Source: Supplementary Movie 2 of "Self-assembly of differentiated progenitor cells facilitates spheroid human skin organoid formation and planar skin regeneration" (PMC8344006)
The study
The authors make keratinocytes, fibroblasts and endothelial cells from human induced pluripotent stem cells (hiPSCs) and test how mixtures of skin cells organise. For the keratinocyte route, they transfect hiPSC colonies with stabilised mRNA for the growth factor FGF-7, together with GFP mRNA as a reporter.

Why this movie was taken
To follow the reporter in living hiPSC colonies after lipid-based mRNA transfection. Green is GFP made from the transfected mRNA; FGF-7 itself is not visible, and there is no other marker. One field, fluorescence only, on an inverted live-imaging microscope. The label reads "mTeSR_GFP P2"; mTeSR1 is the medium used to grow hiPSCs. The text links this movie to FGF-7 plus GFP, but the label names only GFP, so co-transfection here is not certain. The donor line is not given. The printed clock runs from 1 to 48 hours; the exact frame interval is uncertain. Scale bar 100 µm.

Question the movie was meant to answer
When and in which cells is the GFP reporter seen after transfection, and how do the signal and the colonies behave over time?

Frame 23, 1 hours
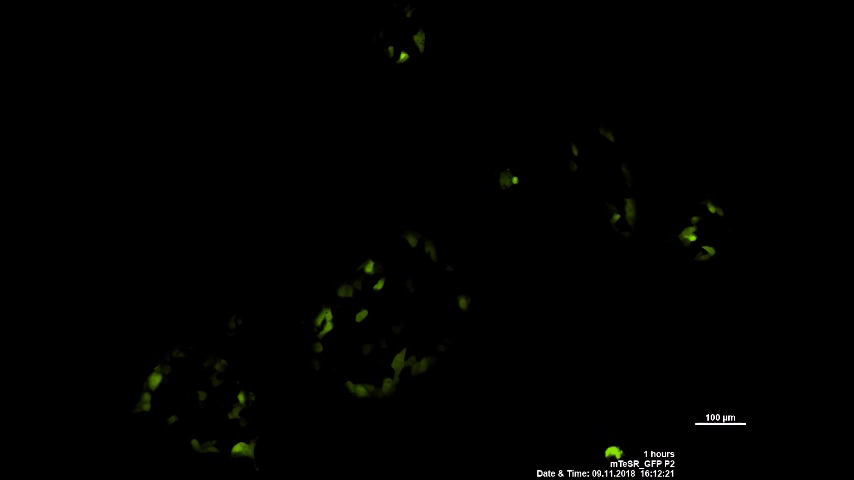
Human iPSCs grow in mTeSR1 as tightly joined epithelial colonies, and here they have been given GFP mRNA in lipid complexes. Cells normally take up such complexes by endocytosis. The mRNA that escapes the endosomes is translated in the cytoplasm without entering the nucleus, so GFP reports successful delivery and translation rather than promoter activity or cell identity. Because the mRNA decays and cannot replicate, expression should be transient, with division diluting both message and protein. The movie tests how long that pulse lasts and how the colonies fare; any FGF-7 is unseen.

Translation is being switched on as recording starts: at 14:22 only about a dozen cells are barely detectable, and by 16:12 GFP fills whole cell bodies in several colonies, with positive area up roughly twentyfold. Those first cells lie inside the colonies as well as at their rims. Time since transfection is not given, but in another lipoplex study GFP appeared about 3 hours after mRNA was added (PMC4169511). Expression is mosaic, as expected if cells took up or released different doses. By now positive cells mostly trace the colony rims, with fewer, often dimmer ones inside. In other pluripotent cultures transfection is likewise confined to the less dense colony margins (PMC4876534), so crowding probably limits uptake inside. The dark interiors are presumably occupied by untransfected cells, which fluorescence alone cannot show.

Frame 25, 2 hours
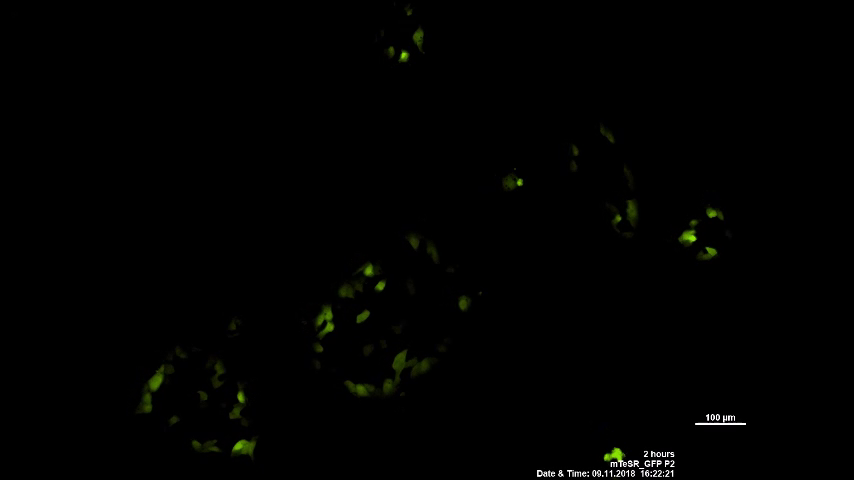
The transfected hiPSCs are still building up GFP: over these ten minutes, from 16:12 to 16:22, essentially the same cells remain positive and bright and faint neighbours keep their ranking, while the signal across the field rises by about a tenth. Protein synthesis and maturation therefore outpace loss, and the kept ranking suggests that their different mRNA doses were set earlier. The hour label counts whole hours since recording began at 14:22, so it gives time from the first image rather than from transfection.

The colonies keep their outlines while some cells change shape, most clearly in the small bright cluster near the lower edge, which goes from a dome to a lobed form. In the small colony farthest right, one rim cell becomes more compact and brighter, perhaps because rounding thickens it rather than because it makes more GFP. The isolated cell now shows clearer dark spots in its cytoplasm, probably vacuoles that exclude GFP. Its bright, round neighbour could be a detaching or dying cell, but its fate is still open.

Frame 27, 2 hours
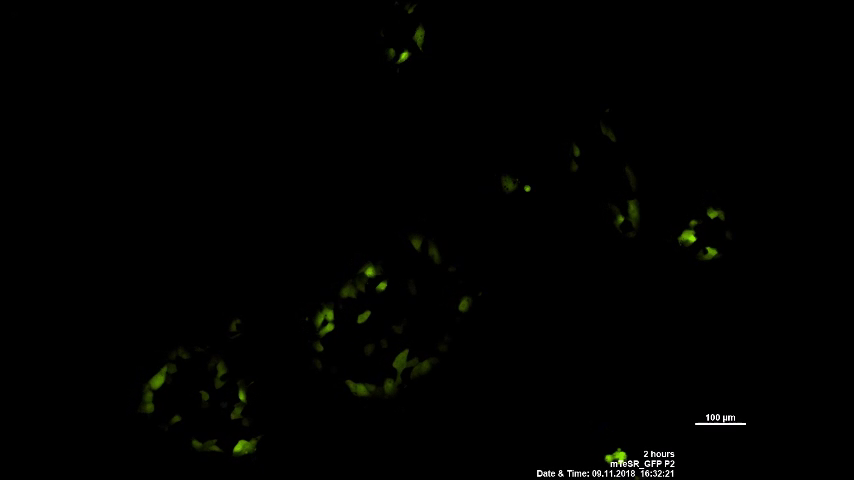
The hiPSCs keep accumulating GFP in an unchanged pattern, with another rise of about a tenth in ten minutes, while the round body beside the isolated cell comes free. It was touching its neighbour and now lies clear of it, having shifted by roughly 20 µm while the larger cell stays in place. So fast a move suggests a weakly anchored body drifting or rolling, rather than crawling. Its compact shape fits a rounded, possibly dying cell or a large shed fragment, but its retained GFP argues that its membrane has not yet ruptured. The larger cell still has vacuole-like dark spots, perhaps a sign of stress from isolation or transfection.

In the uppermost colony, a compact bright cell elongates, and the small cluster near the lower edge becomes more knobbly, with rounded lobes that could be cells rounding up or blebbing. The large colonies keep their shape, and only the faintest cells are newly detectable.

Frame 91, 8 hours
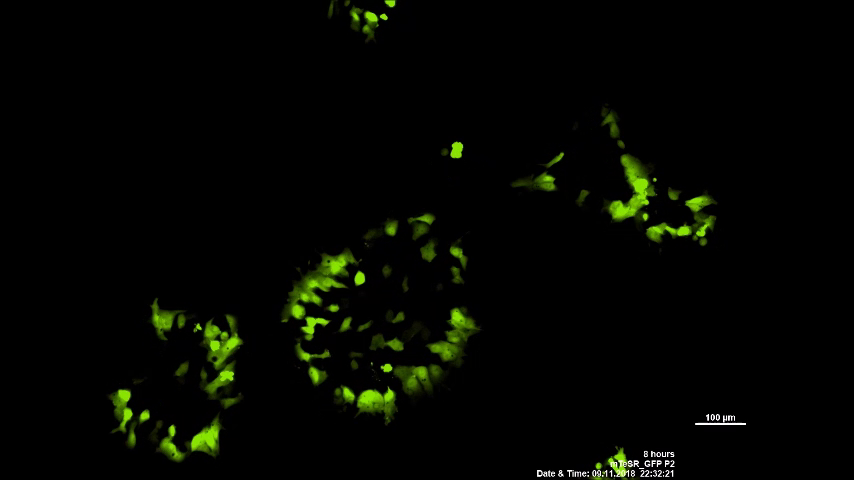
The hiPSCs continue to accumulate GFP: over six hours the signal rises about fivefold, most positive cells brighten and many faint interior cells become detectable. Translation and chromophore maturation still outpace loss. The new interior positives probably held small mRNA doses and crossed the detection limit late, though later endosomal release is possible. Rim cells remain brightest.

Those rim cells spread into ragged, pointed edges as the large colony widens, probably through migration as well as growth. The two right-hand colonies close a gap of roughly 80 µm and touch by about 6 hours, as expected of motile epithelial colonies. A bright cell on the smaller colony's leading edge turns knobbly by 19:12 and scatters into small GFP-filled bodies around the new join by 20:32, which fits apoptosis; the colonies fuse despite it.

By 8 hours, a compact, very bright cell sits amid small fragments inside the large colony; the fragments could be its own blebs or the remains of a neighbour. The isolated cell, still spread at 7 hours, is now two-lobed: division or blebbing. Its round neighbour touched it again by 3 hours, so the earlier separation was not lasting.

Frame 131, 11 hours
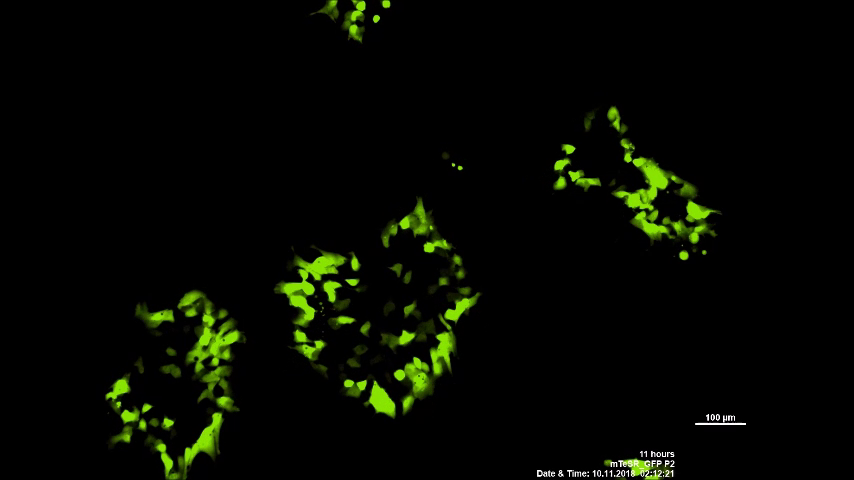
The hiPSCs are still accumulating GFP over these 3 h 40 min, by roughly half again across the field. Positive cells brighten in every colony and faint interior cells become clearer, so protein gain still exceeds loss and dilution. Display saturation now hides differences among the brightest cells.

Some cells die while the colonies survive. The isolated cell becomes knobbly, stays so for nearly two hours, then collapses to small fragments by about 01:00, which favours blebbing death, probably apoptosis, over division. Just inside the large colony's left rim, another bright cell breaks into small bodies within about an hour; these linger and then thin out, perhaps cleared by neighbours. Lipid toxicity, poor attachment or ordinary turnover could each contribute. By contrast, the compact cell near that colony's lower rim stays smooth, round and intact, so the fragments once beside it did not come from its collapse.

The merged right-hand colony pulls in its trailing left edge, fastest in the last 40 minutes, as spread cells become compact. Actomyosin contraction probably drives this.

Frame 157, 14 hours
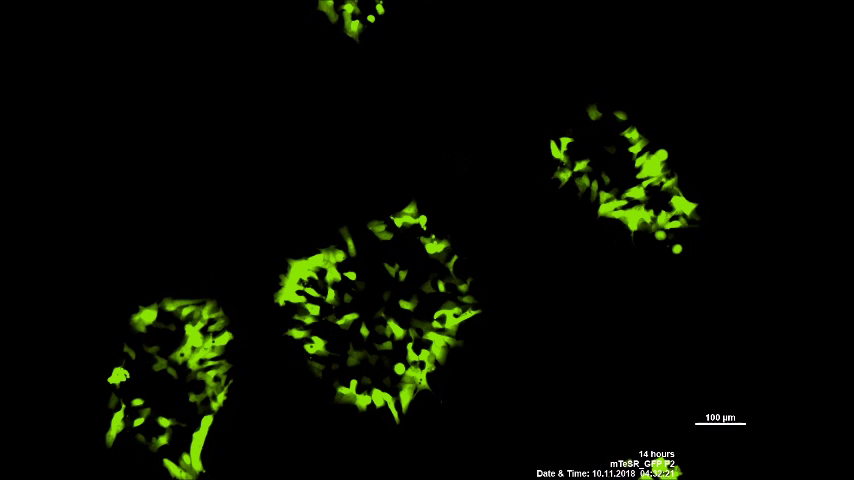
The hiPSC colonies are rounding up and smoothing their outlines, as cohesive epithelia do when E-cadherin adhesion and cortical actomyosin tension act like surface tension. The merged right-hand colony goes from a pinched shape to a shorter oval: its far tip draws in by roughly 40 µm, and GFP-positive cells progressively occupy the waist. This extends the earlier retraction into whole-colony compaction. In the largest colony, elongated cells appear in the notch along its upper rim, while the broad cell at its lowest point gives way to narrower, pointed shapes. The left colony's domed top flattens into a straighter edge.

GFP keeps rising, by about 15% across the field in the same rim-bright mosaic, so translation still exceeds loss and dilution. More cells reach display saturation, so the true gain is probably larger.

The isolated cell's last bright fragment vanishes within ten minutes, between 03:12 and 03:22, more likely by floating off or bursting than by slow decay. A bright cell at the left colony's outer side is knobbly by 04:32 and may be dying. Two round cells stay beside the right-hand colony's tip, and one inside the largest colony stays round and intact, longer than a typical mitosis, so they may be loosely attached or stressed.

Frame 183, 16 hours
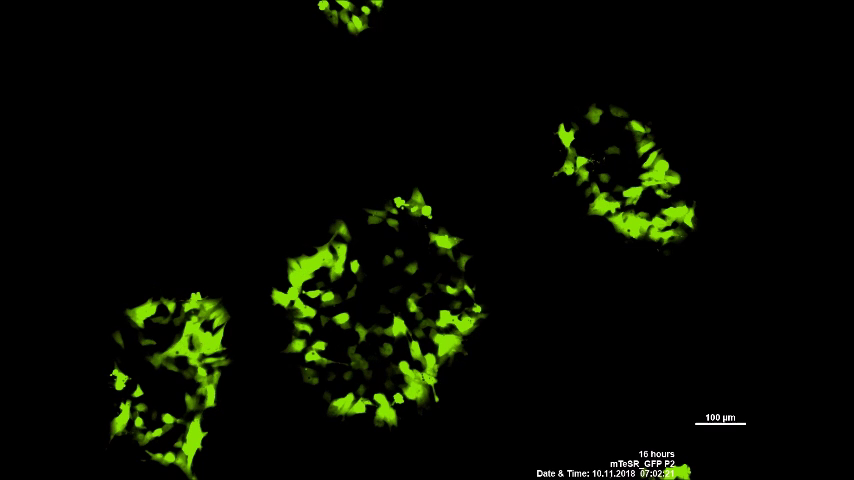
The hiPSC colonies keep tightening while a few of their most strongly expressing cells fail. Many interior cells become compact: a branched, faint cell network inside the largest colony, still visible around 06:12, gives way to several small, rounded faint cells by 07:02. Packing under cell-cell adhesion probably explains this, though some division, which would share out GFP, is possible. The elongated cell in that colony's upper notch shortens but keeps a thin strand to the bright rim band, suggesting continued attachment.

The two round cells beside the right-hand colony take different paths. The nearer one presses against the rim from about 05:12 and is indistinguishable from it by about 06:22, so it has probably reattached or been drawn in. The outer one dims steadily in place from about 05:30 while keeping its size, and is almost gone by 07:02. That fits GFP leaking through a failing membrane, though slow defocus could look similar. Small GFP-filled fragments scatter inside the same colony from about 06:22, probably another death. Knobbly, blebbing-like bodies appear at the tops of the left and largest colonies by about 06:30-06:40, possibly new deaths. GFP still climbs by roughly a tenth across the field.

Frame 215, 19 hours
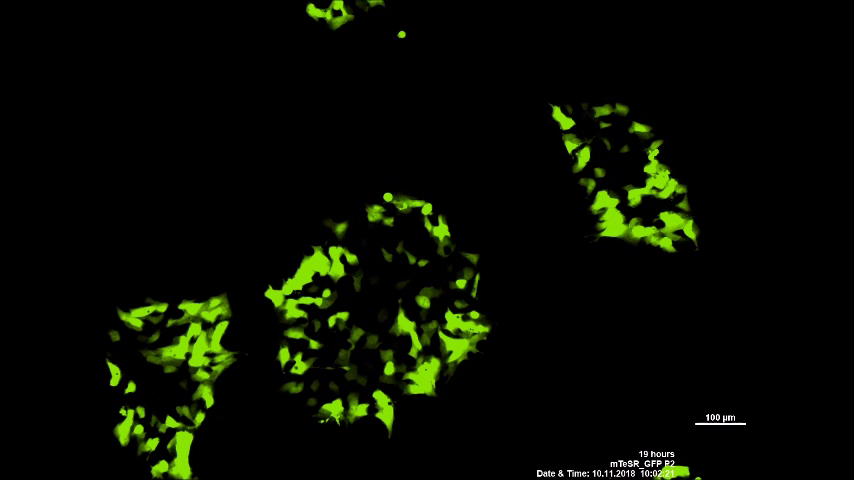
The hiPSC rim cells are pulling outward again, so the earlier tension-driven rounding was only part of a balance between contraction and protrusion. The right-hand colony turns from an oval into an angular sheet with straighter sides and pointed corners, and a cell at the largest colony's lowest point draws out a long tip. Straight edges between corners fit contractile tension spanning a few strongly anchored cells.

Inside the largest colony, one bright cell compacts by 08:52, splits into two side-by-side round bodies at 09:12, and both re-spread from 09:22. This is probably mitosis, which would split its GFP between daughters.

The knobbly bodies at the colony tops smooth into round ones. The left colony's loses most of its GFP between 08:12 and 08:32 while its round outline persists, then is gone by about 09:12, which fits a failing membrane in a dying cell; the largest colony's stays bright, so its death is unproven. A round cell beside the uppermost colony, already separate by 08:42, moves away by 10:02 still holding GFP, and new knobbly shapes appear along the right-hand colony's outer rim. The notch cell loses its visible strand but stays put, perhaps held by unlabelled neighbours. GFP still rises, though more slowly.

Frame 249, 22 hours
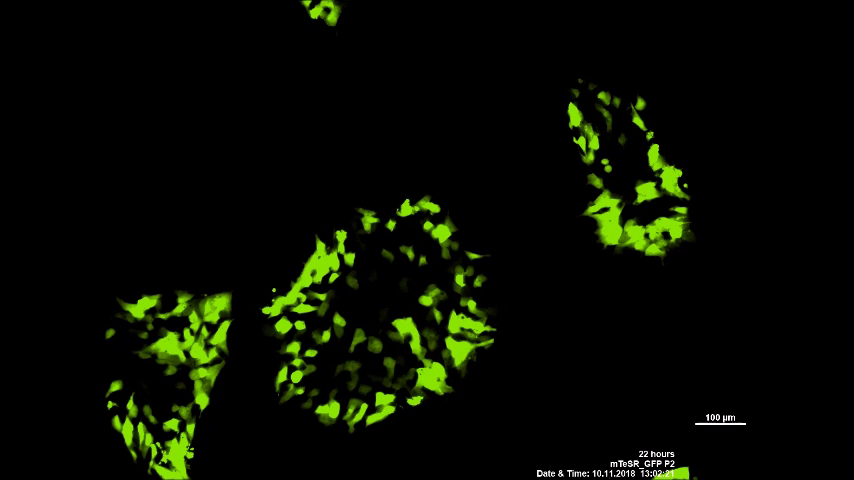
The hiPSC colonies keep losing brightly expressing rim cells, but most of the epithelium stays intact. At the largest colony's left tip, a pointed cell rounds up by 10:32, breaks into small GFP-filled bodies by 11:32, and only one or two remain by 13:02. Rounding then fragmentation fits apoptosis; neighbours may engulf the pieces, or they may float away. The round cell at that colony's top, whose death was unproven, stays smooth until about 12:02, and knobbly bodies cover its place from 12:12 onward, so it or the cell beside it is probably dying. Similar knobbly bodies appear low in the left colony. High mRNA or lipid dose could contribute, but bright cells are also the easiest deaths to see.

Contraction regains the upper hand over protrusion: the largest colony's lower tip retracts by about 12:02, and the right-hand colony pulls in its upper-left corner, narrowing its upper half. The free round cell dims in place to half its brightness between 12:02 and 12:12 and is nearly gone at 12:22, which fits lysis or GFP leakage better than drift. Surviving cells keep strong GFP, and the field-wide rise is levelling off, so synthesis no longer clearly outruns loss and dilution.

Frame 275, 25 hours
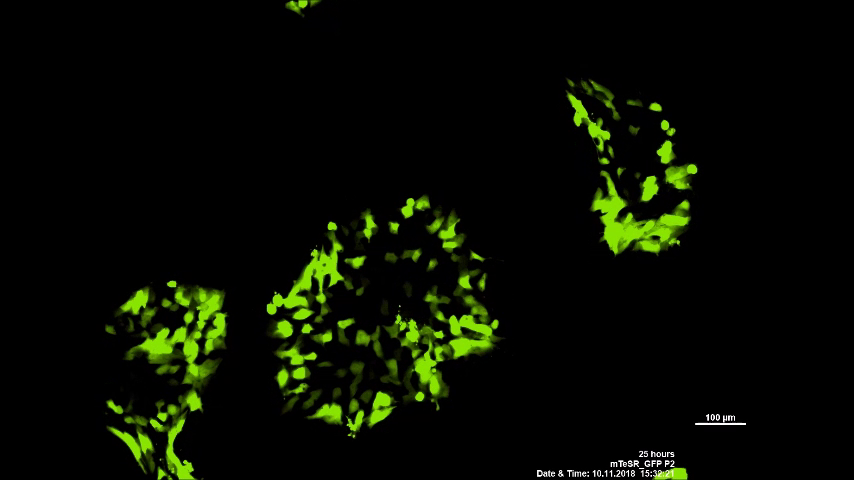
The hiPSCs are losing another strong expresser, this time deep in the epithelium, so death is not confined to exposed rims. Inside the largest colony, a long bright cell rounds at one end by 13:32, is replaced by compact bodies by 13:52 and is scattered into small GFP-filled fragments by 14:22. This fits apoptosis; the pieces persist for over an hour, so clearance is slow. Knobbly bodies also form at that colony's lowest tip by 15:32, but their fate is open.

Tension is reshaping the colonies. The right-hand colony's left flank becomes a concave arc between a redrawn upper point and a bright base whose side protrusions shorten, probably because actomyosin pulls between anchored corners. Cells low in the left colony stretch into long strands around a widening dark area, which could be a gap or untransfected cells. One rim cell of the largest colony holds out a thin process, either a protrusion or a retraction fibre.

GFP has reached its plateau: the field-wide signal no longer rises, although surviving cells stay bright and saturation hides the very top. In another lipoplex study, single-cell GFP peaked at about 20 hours (PMC4169511), which is compatible although time since transfection is unknown here.

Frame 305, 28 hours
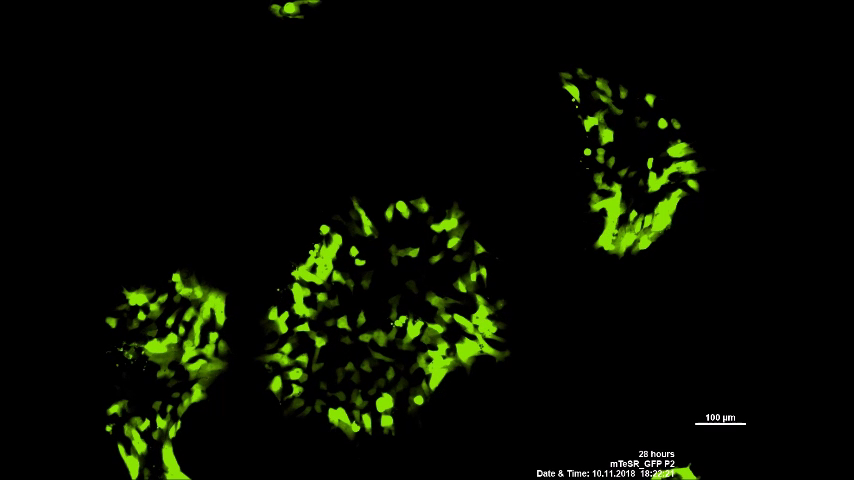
The hiPSC colonies test their margin with short-lived protrusions, then pull back under tension. At the base of the right-hand colony, bright cells push out a tip roughly 30–40 µm by 16:22, mostly withdraw it by 16:52, and settle into a smoother arc by 18:22. Actin-driven protrusion without lasting adhesion, followed by actomyosin contraction, probably explains this. The largest colony's thin process lasts about two hours before shortening, which argues for a semi-stable attachment.

More strong expressers fail. Along the right-hand colony's concave flank, the continuous bright band breaks into separate cells; tiny fragments appear by 16:52, and one smooth round cell ends up outside the rim. Fragments also appear inside the left colony by 16:52 and persist, probably apoptotic. The largest colony's interior debris has dwindled, but a few pieces remain about four hours after fragmentation, confirming slow clearance.

Low in the left colony, stretched strands shorten into compact cells. Survivors stay bright.

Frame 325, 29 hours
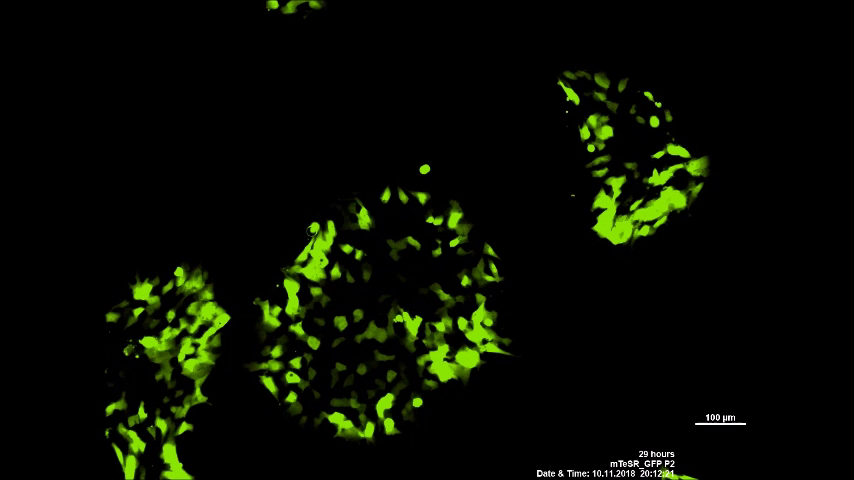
Proliferation and cell loss run side by side in the hiPSC epithelium. At the largest colony's upper-right rim, a bright cell rounds by 18:52, appears as two small, side-by-side bodies by 19:12, and re-spreads from 19:32 into a bright pair. That sequence fits mitosis better than blebbing death, and division would share the GFP between daughters, diluting the pulse.

At the same colony's top, a smooth round cell shifts over its neighbours, then leaves between 18:52 and 19:12; by 20:12 it lies roughly 50 µm outside, still full of GFP. Its neighbours close ranks without a gap, suggesting it was only loosely attached on top. Its intact outline makes detachment more certain than death.

The left colony pulls out a sharp corner toward the largest colony, holds it for about an hour, then blunts it before any visible contact, as protrusion again yields to tension. Its interior fragments thin out, by clearance or dispersal. Most survivors remain bright.

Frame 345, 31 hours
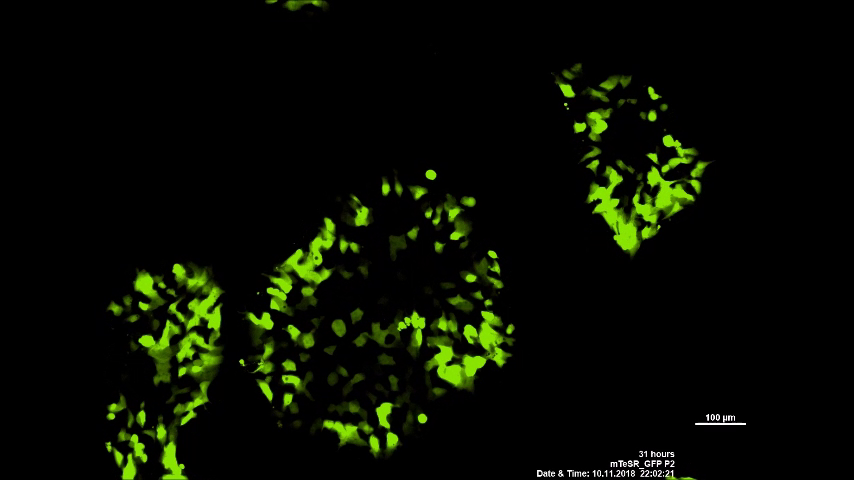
The hiPSCs now lose strong expressers in two visibly different ways. At the largest colony's left tip, a spread cell still present at 21:12 turns knobbly by 21:22 and leaves only small fragments by 21:42, which again fits apoptosis. On its upper-left rim, a bright body instead becomes a ring around a small core, fades by 21:42 and is gone by 22:02. Losing GFP without scattering pieces suggests swelling and leakage, or degradation inside a neighbour, though a rounded cell lifting out of focus can also show rings. The lobed cluster deep inside sheds more small bodies and is probably also dying.

Protrusions yield to tension: the largest colony's long right-hand process lasts until about 21:42, then withdraws, and the left colony's corner flattens. The right-hand colony instead draws its broad base into a point, while its bright band opens into branched cells, as if regripping.

The detached cell remains round and GFP-filled nearly two hours later, supporting detachment before any lysis. Total GFP across the field still holds, but it is spread over a larger positive area and fewer cells are saturated than a few hours ago. GFP per cell is therefore probably already falling, through division and spreading as well as mRNA decay.

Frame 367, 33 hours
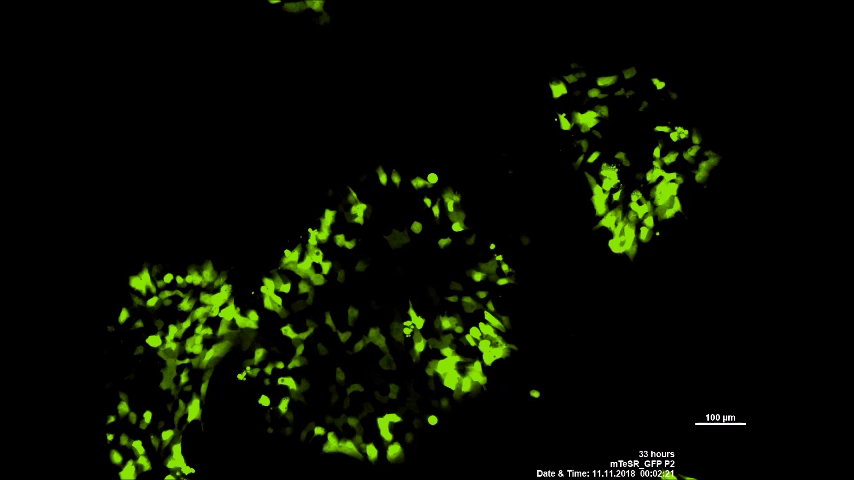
The left and largest hiPSC colonies join, as a protrusion between them finally holds. The left colony re-forms its corner by 22:42 and meets a bright rim cell of the largest colony at about 23:22. By 00:02 that cell lies against the left colony, with faint cells spanning the junction. New E-cadherin contacts probably anchor the bridge and let actomyosin pull across it, as the left colony's flank below becomes a concave arc. Unlabelled cells could have touched earlier.

Cell turnover continues. Just inside the largest colony's left rim, a cell rounds by 23:02 and appears as two small neighbouring bodies at 23:42, suggesting division; another bright pair at the upper-left rim separates at about 23:02 and spreads again. In the right-hand colony, one flank cell becomes knobbly by 23:42 and tiny fragments surround another bright cell by 00:02, but whether either is dying is open. A compact cell leaves the largest colony's right rim around 22:12, travels roughly 150 µm over about an hour, then pauses still full of GFP. Steady movement at that speed fits drifting better than crawling. Total GFP holds roughly level as the positive area grows and fewer cells saturate, consistent with dilution of what each cell carries.

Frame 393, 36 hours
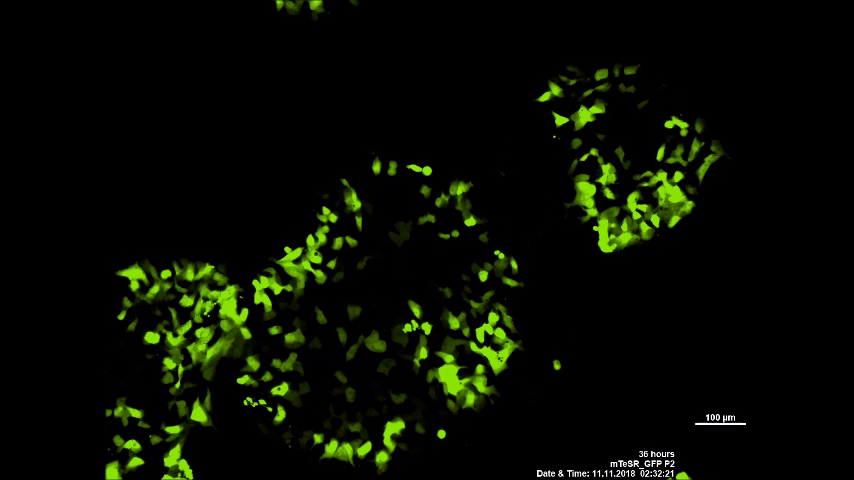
The hiPSC colonies keep shifting between protrusion and contraction. In the right-hand colony, a spread flank cell pulls out a point by 00:52 and withdraws it into a blocky shape by 01:12, while the tapered base becomes an oblique, straighter edge, as expected when actomyosin tension redistributes between anchors. The long strand along the left colony's lower flank gives way to separate cells, so its tension was probably not sustained.

Cell death continues: a cell at the largest colony's lower-left rim stays round until 01:52, becomes knobbly by 02:02 and is a string of small bodies by 02:32, fitting apoptosis. Small GFP-filled bodies also appear on the left colony's side of the new junction by 02:32. The right-hand colony's two bright cells that had knobbly surfaces or nearby fragments both remain bright, so their death is not supported and the fragments may have been debris.

The detached cell moves on by another roughly 70 µm, mostly after 01:12. Its gradual pace and changing oval outline allow crawling as well as drift. Total GFP still holds, but the saturated share of the positive area is now well below its level a day into the movie, so brightness per cell is slipping.

